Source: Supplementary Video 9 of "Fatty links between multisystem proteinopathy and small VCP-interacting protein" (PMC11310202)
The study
The authors ask whether fatty acids attached to the N-terminus of small VCP-interacting protein (SVIP), a co-factor of the ATPase VCP, affect where the two proteins sit in the cell and how cells fare when both are expressed. They use tagged proteins and point mutants in cultured cells.

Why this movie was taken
It is one of a live-imaging set combining wild-type or mutant SVIP with wild-type or disease-variant VCP. Here HEK293T cells are transiently transfected with wild-type VCP-GFP (green) and G2A-SVIP-mCherry (red), in which glycine 2, the predicted myristoylation site, is replaced by alanine. Green and red overlap appears yellow to orange. LysoTracker Deep Red, shown in cyan, marks lysosomes. It is a single merged panel, taken on a Nikon AXR confocal microscope at 60× magnification, at 37 °C and 5% CO2, the day after transfection. Frame interval and scale are not given, and no clock or scale bar is visible in the frames supplied.

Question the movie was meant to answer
Where are VCP and G2A-SVIP in the cell relative to lysosomes, and what happens to the cells expressing them over time?

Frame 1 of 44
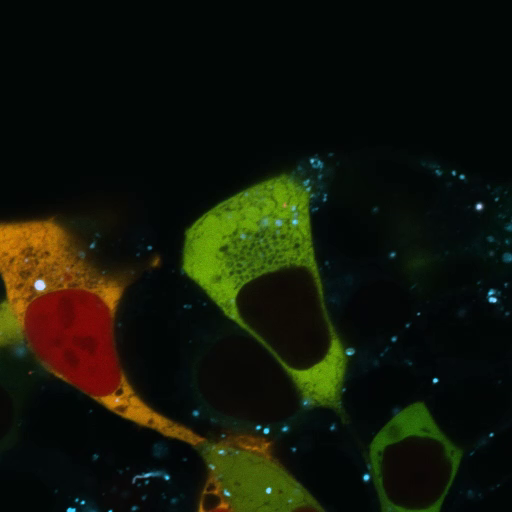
VCP is a hexameric ATPase that pulls ubiquitinated proteins out of membranes and complexes, supporting ER-associated degradation, autophagy and lysosome upkeep. Cofactors direct where it works. SVIP is a small cofactor that binds VCP and, when overexpressed in HeLa cells, draws it to the plasma membrane, foci and vacuoles, an effect that needs glycine 2 (PMC3164199). Replacing glycine 2 should block myristoylation, so the movie tests where SVIP and VCP go without that anchor, and how the cells fare.

At the start, G2A-SVIP behaves as a largely soluble protein. In the strongly co-expressing cell it fills the cytoplasm along with VCP and the nucleoplasm without it, sparing darker patches that are probably nucleoli. SVIP-mCherry is probably small enough to diffuse into the nucleus, and it is no brighter there than in the cytoplasm, so no nuclear retention need be assumed. VCP-GFP stays out. Its hexamer is too large to diffuse through nuclear pores, but size isn't the whole reason: in other work VCP occupies both cytosol and nucleus (PMC3164199, PMC11068011). Neighbours expressing mainly VCP also exclude it from the nucleus, where only a trace of mCherry signal shows.

Neither protein visibly coats the lysosomes, which appear as scattered LysoTracker puncta, also in untransfected cells. One large, bright lysosome sits beside the SVIP-filled nucleus. In the tallest VCP-rich cell, many small round compartments beside the nucleus exclude VCP; most lack LysoTracker, so they are probably not acidic lysosomes, but their identity is unknown. Near the lower edge of the field, a VCP-rich neighbour overlaps most of a second co-expressing cell. The expressing cells are still spread and intact.

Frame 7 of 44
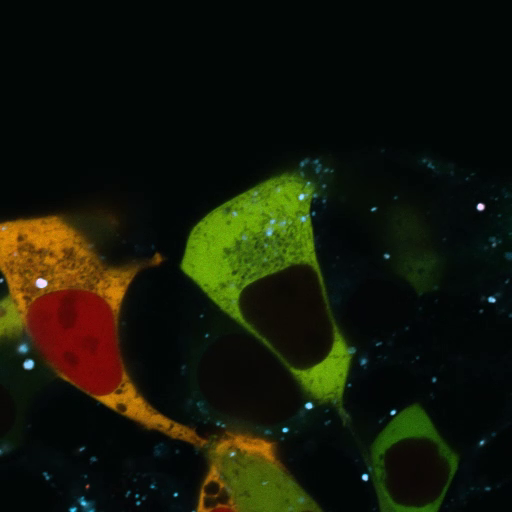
G2A-SVIP and VCP hold the same distribution while lysosomes keep moving through the cytoplasm around them. SVIP still fills the nucleus of the strongly co-expressing cell and VCP stays out, so the partition is stable over this interval. Unchanged fluorescence doesn't rule out individual molecules exchanging across the nuclear envelope.

Lysosomes in the tall VCP-rich cell shift among the small VCP-excluding compartments, probably by transport along microtubules, with no VCP rim forming on them. Beside the co-expressing cell, two large acidic bodies become sharp, probably in a faintly VCP-positive neighbour. One first shows as a blur and then shifts sideways, so it probably moved into the focal plane rather than forming there.

The large lysosome next to the SVIP-filled nucleus stays put but gains some mCherry-channel signal. A similar punctum in a cell without evident SVIP does too, so autofluorescence or dye bleed-through is as likely as SVIP uptake. No expressing cell rounds up or blebs.

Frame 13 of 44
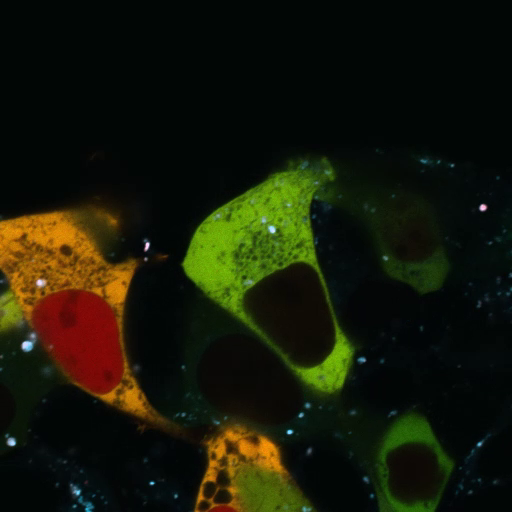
The second co-expressing cell now comes into view from under its VCP-rich neighbour, and its large compartments that exclude both G2A-SVIP and VCP come with it. The two cells overlap, and as the optical section shifts the neighbour recedes while roughly three times as much of the co-expressing cytoplasm is cut. A few dark vacuoles beside its nucleus thereby become a cluster extending toward the apex. In the upper cell, a round vacuole also sharpens and persists. None has LysoTracker signal, so they are probably not acidic lysosomes. In other work, SVIP overexpression caused vacuolation, with vacuoles that seemed to come from the ER (PMC3164199), so stress on VCP-dependent ER function is a plausible guess.

The changing section explains more of this than new vacuole formation does. It also brings different nucleoli into the SVIP-filled nucleus and a dark nucleus into a faint VCP cell. Vacuole growth therefore isn't established.

The lysosome beside the SVIP-filled nucleus dims, probably as it leaves the section, which weakens any idea of progressive SVIP uptake. One of the neighbour's paired acidic bodies blurs out of view, while an elongated one appears near the upper cell's protrusion. SVIP still fills the nucleus, VCP stays out, and the cells remain spread without blebbing.

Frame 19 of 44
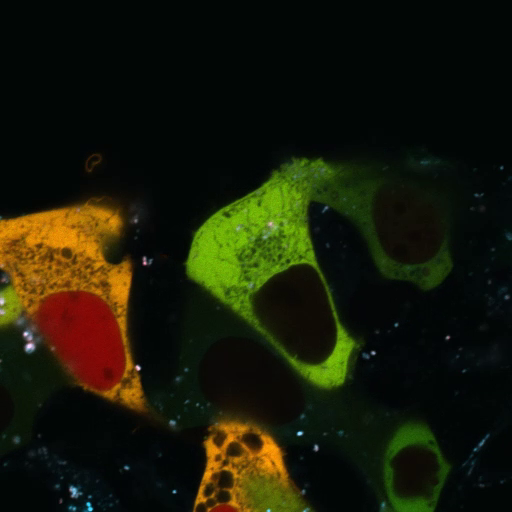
The lower co-expressing cell is heavily vacuolated: large compartments excluding both G2A-SVIP and VCP now reach from the nucleus to its apex. They still lack LysoTracker signal, which supports swollen non-acidic compartments, possibly ER, over enlarged lysosomes. Blurred dark patches already lay at the apex, so these vacuoles probably came into focus rather than forming now. Nucleoli sharpening in the faint VCP cell, and a thin loop carrying both proteins appearing outside the upper cell, point to the same focal shift. The loop is probably a fine membrane process or shed fragment, and isn't evidence of blebbing.

The lysosome above the SVIP-filled nucleus fades away, probably out of plane, while several acidic bodies gather in view along the nucleus's other side, apparently in the neighbour. Their mixed mCherry and LysoTracker signal remains ambiguous. SVIP still fills the nucleus without VCP, and both expressing cells stay spread, so vacuolation has not yet led to visible collapse.

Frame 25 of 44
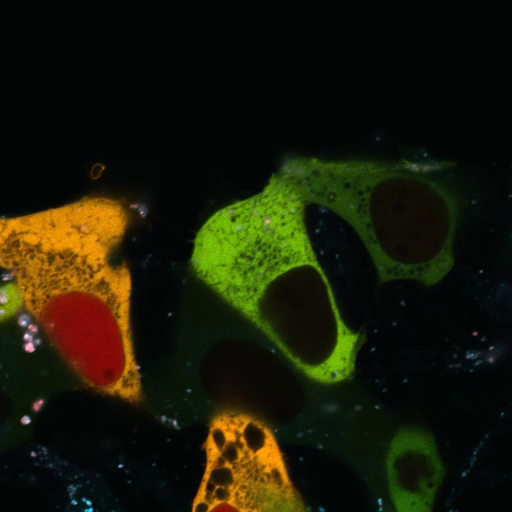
The lower co-expressing cell shows its most heavily vacuolated section so far, now that its VCP-rich neighbour has almost left the plane. Its largest apical vacuole looks bigger and longer, and one above the nucleus is broader, while some smaller neighbours are lost from view. Swelling or fusion could do this, but cutting the same vacuoles at a different level is more likely: the SVIP-filled nucleus loses about an eighth of its section over the same interval, and no merger is visible. The vacuoles still lack LysoTracker signal.

Small round compartments that exclude VCP also become clear in the faint VCP cell, which has little evident SVIP. Small compartments therefore don't require abundant SVIP, whereas the largest remain in the co-expressing cell. One small compartment is a ring enclosing VCP-containing cytoplasm; a curled mitochondrion or a cupped membrane could give that shape.

Lysosomes stay mobile: a pair beside the upper cell drifts along its edge and fades, while two more acidic bodies appear below the cluster in its neighbour, probably by transport or entry into focus. The small VCP cell's nucleus narrows and becomes lobed, plausibly a section nearer its edge. SVIP and VCP keep their nuclear partition, and no expressing cell rounds up or blebs.

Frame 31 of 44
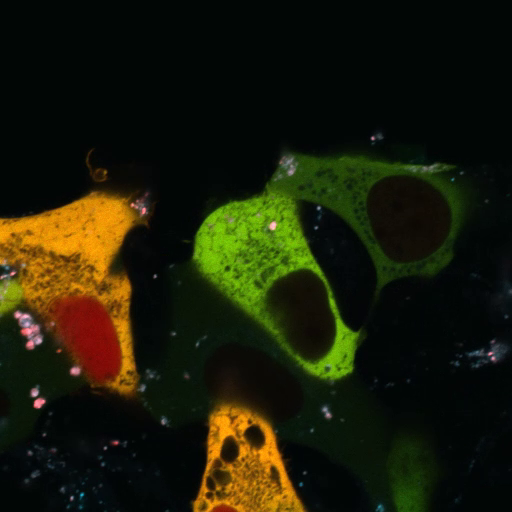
The lower co-expressing cell stays heavily vacuolated. Its middle apical vacuole roughly doubles in section while a small neighbour disappears, and the largest earlier one shrinks slightly. Fusion could explain the first two changes, but no merger is caught, and a shifting section accounts for all three. The cells' nuclei support that: the SVIP-filled nucleus loses about a quarter of its section and its visible nucleolus without changing brightness, while the small VCP cell's nucleus vanishes as that cell blurs, supporting the earlier edge-of-nucleus reading over nuclear collapse.

The upper cell's cytoplasm next to this nucleus is still crowded with short, winding profiles that exclude both proteins, probably mitochondria or other organelles. By the end a notch cuts between this organelle-rich cytoplasm and the flank of the SVIP-filled nucleus, the first sign that they may not be one continuous cell body. The loop outside it gains a thin tail, favouring a fine membrane process over a bleb.

Acidic bodies sharpen beside the nucleus, at the upper cell's corner and within the tall VCP cell, probably through focus and transport. None gains a clear VCP or SVIP coat. SVIP's nuclear partition persists, and the main co-expressing cells remain spread.

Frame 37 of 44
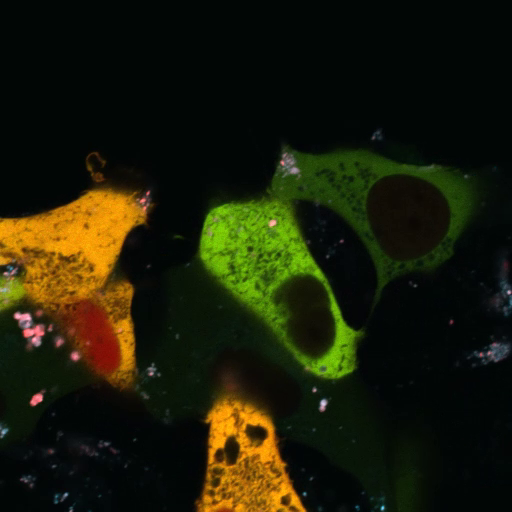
The upper co-expressing region resolves into what are probably two overlapping cells. A convex border appears along its organelle-rich cytoplasm and separates it from the smaller flank of cytoplasm beside the SVIP-filled nucleus. Both sides carry SVIP and VCP at similar levels, so they looked continuous in earlier sections; a deep lobe of one cell is the alternative. The SVIP-filled nucleus loses nearly half its section while staying equally bright, which fits the plane leaving it rather than SVIP leaving it.

The lower cell's vacuoles change outline rather than steadily enlarging. Its right apical vacuole, round until the last frame or two, becomes notched, the middle one widens and then narrows, and a broad one closer to the nucleus gives way to small profiles. Vacuoles that rise and fall out of step are expected when a plane passes through them, so neither fusion nor shrinkage is established.

The tall VCP-rich cell now shows many short, winding profiles excluding VCP, like those in the upper co-expressing cell. These profiles, probably mitochondria or ER-related, therefore don't need abundant SVIP. A thin VCP-positive strand lies beyond its edge, perhaps a retraction fibre, and its nucleus becomes indented with soft margins, again a sloping section.

Lysosomes gather into a compact cluster near the SVIP-filled nucleus's lower end, in the adjoining faint VCP cell, probably by transport, without a clear VCP or SVIP coat. No main expressing cell collapses.

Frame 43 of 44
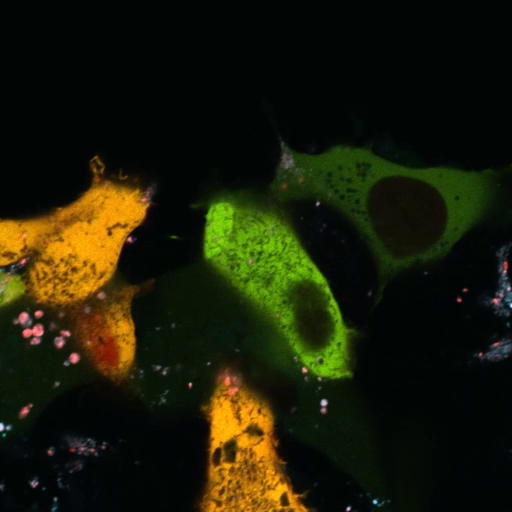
The focal section now leaves the middle of several cells, and neither main co-expressing region has collapsed. The upper cell's convex border sharpens and passes over the nucleated one, supporting two overlapping cells. The SVIP-filled nucleus shrinks to a small patch, partly under this border and partly behind its own cytoplasm, which closes over it with organelle shadows. What is left stays as bright as before and the tall VCP cell's nucleus softens too, so a section grazing the nuclear surface explains this better than SVIP export or envelope rupture.

The lower cell's vacuoles become angular and hazier inside, as expected near their margins, so they needn't be shrinking. At its apex, acidic bodies emerge gradually from a blur and sharpen. They probably entered focus. Their strong mCherry-channel signal still can't separate SVIP uptake from autofluorescence, bleed-through or a change in the dye.

The large acidic bodies beside the nucleus, which lie in the faint VCP neighbour, are joined by more round bodies without a clear VCP rim. The smaller lysosome cluster by the nucleus's lower end scatters into loose rows, so that gathering was temporary. The tall VCP cell gains a smooth, VCP-rich corner with few organelles, possibly a fold or an overlapping cell edge. Short processes appear beside the co-expressing cells, without obvious rounding or blebbing.

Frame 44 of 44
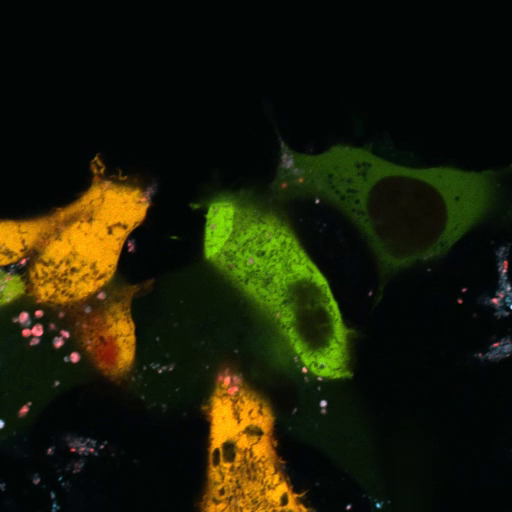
The cells reach the end of the movie intact, with only small changes over this single-frame step. Small lysosomes in the faint VCP cell between the two co-expressing regions rearrange into a short row, and one bright punctum that had stood apart from them vanishes, consistent with fast transport or movement out of focus. The larger acidic bodies at the lower cell's apex and in the neighbour barely move, and none gains a clear VCP or SVIP rim.

The tall cell's VCP-rich corner now has a sharp, curved inner border. It contains an acidic punctum and short VCP-excluding profiles, so an organelle-free bleb is unlikely; a fold or an overlapping cell fits better. The lower cell's vacuoles remain hazy, as near their margins, and show no clear change.

Overall, G2A-SVIP and VCP share the cytoplasm without visible enrichment at lysosomes, and SVIP alone fills the nucleus. The companion recordings with wild-type SVIP differ at membranes: VCP gathers on rings and puncta, and in one SVIP joins it there and along the cell edge. Wild-type SVIP enters the nucleus in that recording too, so what fits loss of the anchor is the missing membrane pool, not the nuclear signal. Vacuolated co-expressing cells survive the recording, but its duration is unknown.

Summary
VCP unfolds ubiquitinated proteins during ER and lysosome quality control, and SVIP is one of its cofactors. Removing SVIP's myristoylation site should weaken its membrane attachment. From frame 1, G2A-SVIP and VCP share the cytoplasm of the co-expressing cells, and SVIP also fills the nucleus while VCP stays out. This partition persists wherever the nucleus is clearly sectioned.

Most slow changes come from the optical section moving steadily through stacked cells. The SVIP-filled nucleus's section holds through frame 7, then falls steadily to almost nothing by frame 43 while staying equally bright. A VCP-rich neighbour gives way to the lower co-expressing cell between frames 7 and 25, and from about frame 33 the upper co-expressing region resolves into what are probably two overlapping cells. Large compartments that exclude both proteins and lack LysoTracker come into view in the lower cell, are prominent at frame 25 and thin out by frame 44, as expected for vacuoles being sectioned; growth or fusion is not shown.

Lysosomes do move: small ones gather near the lower end of the SVIP-filled nucleus by frame 37 and scatter into loose rows by frame 43. The cells stay spread without obvious blebbing. Real durations are unknown.

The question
The movie answers this partly. Frames 1, 13 and 25 clearly show VCP in the cytoplasm and G2A-SVIP in both cytoplasm and nucleus. Neither visibly coats lysosomes, including the large acidic bodies in frames 25–44, although bright cytoplasmic signal could hide a weak membrane pool. In companion recordings with wild-type SVIP, VCP gathers on rings and puncta, and in one SVIP joins it there and at the cell edge. The contrast agrees with HeLa cells, where G2A-SVIP failed to relocate VCP (PMC3164199). Overlap doesn't prove that SVIP and VCP bind each other.

Frames 1–44 show the main co-expressing cells surviving, one heavily vacuolated, but not whether vacuoles grow or harm the cell. Few cells, unequal expression between recordings, a moving section and unknown timing keep the comparison tentative.

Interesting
Acidic bodies shift from mainly LysoTracker signal (frame 1) toward mCherry-channel signal (frames 25–44), even in cells without obvious SVIP: the ratio rises about threefold across this movie. I am fairly sure that much of this is the dye, because the ratio also climbs, from about 1.5 to 2.5, outside strongly expressing cells in a wild-type SVIP companion. Different bodies entering the plane may add to it. Dye bleaching or light-driven conversion to shorter-wavelength emission, known for other organic dyes (PMC11543600), is the likeliest cause; falling acidity or SVIP uptake in some bodies is possible. LysoTracker-only cells imaged identically, and SVIP immunostaining, would separate these.

Nuclear SVIP is abundant without visible VCP, so much of it is probably not bound to VCP-GFP there. Wild-type SVIP is also nuclear in a companion recording, so this pool doesn't depend on the mutation; high expression or the tag could explain it. VCP-rich cells with little SVIP have only a trace in the nucleus, so excess over VCP may matter, a guess. Photobleaching, mCherry alone, endogenous staining and an SVIP-to-VCP dose series would test it.

Large LysoTracker-negative vacuoles occur in a co-expressing cell, while smaller VCP-excluding compartments occur in cells with little evident SVIP. Another G2A recording also has several vacuolated co-expressing cells. This could reflect dose-dependent ER or endosome swelling, a tentative idea from few cells; the small compartments could instead be rounded mitochondria. ER, endosome and mitochondrial markers, focus-locked 3D imaging and an SVIP expression series would test it.

